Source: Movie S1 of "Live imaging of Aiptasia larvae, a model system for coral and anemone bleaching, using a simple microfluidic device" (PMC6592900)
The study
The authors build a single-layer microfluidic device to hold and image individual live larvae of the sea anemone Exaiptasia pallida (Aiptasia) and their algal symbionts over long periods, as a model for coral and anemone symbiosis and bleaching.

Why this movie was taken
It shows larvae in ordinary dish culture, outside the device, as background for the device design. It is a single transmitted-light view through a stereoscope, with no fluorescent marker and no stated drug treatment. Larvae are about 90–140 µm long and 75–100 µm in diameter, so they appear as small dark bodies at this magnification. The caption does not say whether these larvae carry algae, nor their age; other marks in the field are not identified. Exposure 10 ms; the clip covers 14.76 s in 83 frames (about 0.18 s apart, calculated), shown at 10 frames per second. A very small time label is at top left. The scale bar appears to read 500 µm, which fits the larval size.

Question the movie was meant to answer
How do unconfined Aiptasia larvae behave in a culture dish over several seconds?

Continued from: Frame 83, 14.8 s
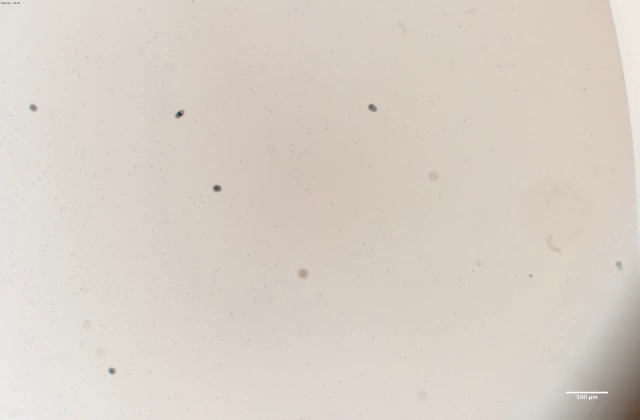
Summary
Aiptasia larvae are ciliated planulae; in planulae generally, beating cilia drive the body end-first, and a larva this small stops almost as soon as they do. Here four larvae crossed the dish, mostly at 35–150 µm/s, and the cilia themselves were never resolved. The lowest held the steadiest course, about 1.4 mm net in 14.8 s. The other three steered by turning their long axes, and their turns alternated. The central and rightmost turned left, as viewed, from about 4 to 8 s, swung back right until about 11 s, then turned left again, a cycle of roughly seven to eight seconds. The central larva rounded and slowed during its right-hand swing (9.5–10.8 s) and was back at pace by 11.9 s, probably after tipping through depth. The left larva of the upper pair alternated faster: its left-hand turns began near 1.3, 6.8, 10.3 and 13.0 s, each about 310–370 µm farther along, while its mean pace doubled from about 75 to 150 µm/s. It peaked near 240 µm/s at 14.4 s. The dark-cored larva pivoted one way and back but ended only about 60 µm from its start. A sixth body, probably a larva, advanced about 0.7 mm along the dish edge while coming into focus.

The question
Over about 15 s, unconfined larvae mostly swim almost continuously, each at its own changing speed and heading, without visible aggregation. Comparing 0.0, 5.4, 9.5 and 14.8 s shows four larvae travelling about 1.0–1.4 mm net, roughly ten body lengths, while the dark-cored one stays put. Frames from 7.7, 10.4 and 13.1 s show turning to the left, then to the right, and then the return of the left-hand turn in the central and rightmost larvae. The movie answers clearly how far they travel in the viewing plane, but only partly how they behave overall: depth, body spin and ciliary beat are not resolved, and the sample is about six larvae. The travel explains why confinement helps imaging, although no confined larvae are shown for comparison.

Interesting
1. Three larvae trace alternating turns, and the two slower ones share nearly the same period and phase. A repeating cycle on a steady advance fits the paths better than a smooth bend, and the central larva shortens without widening as it slows, as foreshortening would cause. Helical swimming is likely (moderate confidence); the matching phases may be chance or a shared cue. Simulated ciliated swimmers generally follow helices when their ciliary waves are chiral (PMC8187229). Three-dimensional tracking with high-speed imaging of cilia would test this.

2. The left larva of the upper pair shortens its cycle as it speeds up, keeping nearly the same distance per cycle. That suggests stronger ciliary drive scaling swimming and rotation together, with low to moderate confidence from one larva. Measuring ciliary beat frequency in a larva that changes speed would test it.

3. The four main travellers all end displaced toward the same, brighter-looking side, and a current is not the reason: over a hundred tiny moving specks in the same water, probably motile microorganisms, head in all directions with no net drift. Attraction to light or chance remains. Confidence in attraction is low, because the brightness may come only from the optics, the sixth body did not head that way, and *Acropora millepora* larvae showed no phototaxis (PMC13245902). Reversing the illumination would separate these.

4. The dark-cored larva pivots without travelling, and lying side-on does not restore travel. It may be attached, damaged, preparing to settle or burdened by dense contents; all are guesses, though its lack of net travel is certain. Algal autofluorescence, ciliary imaging and longer tracking could distinguish them.

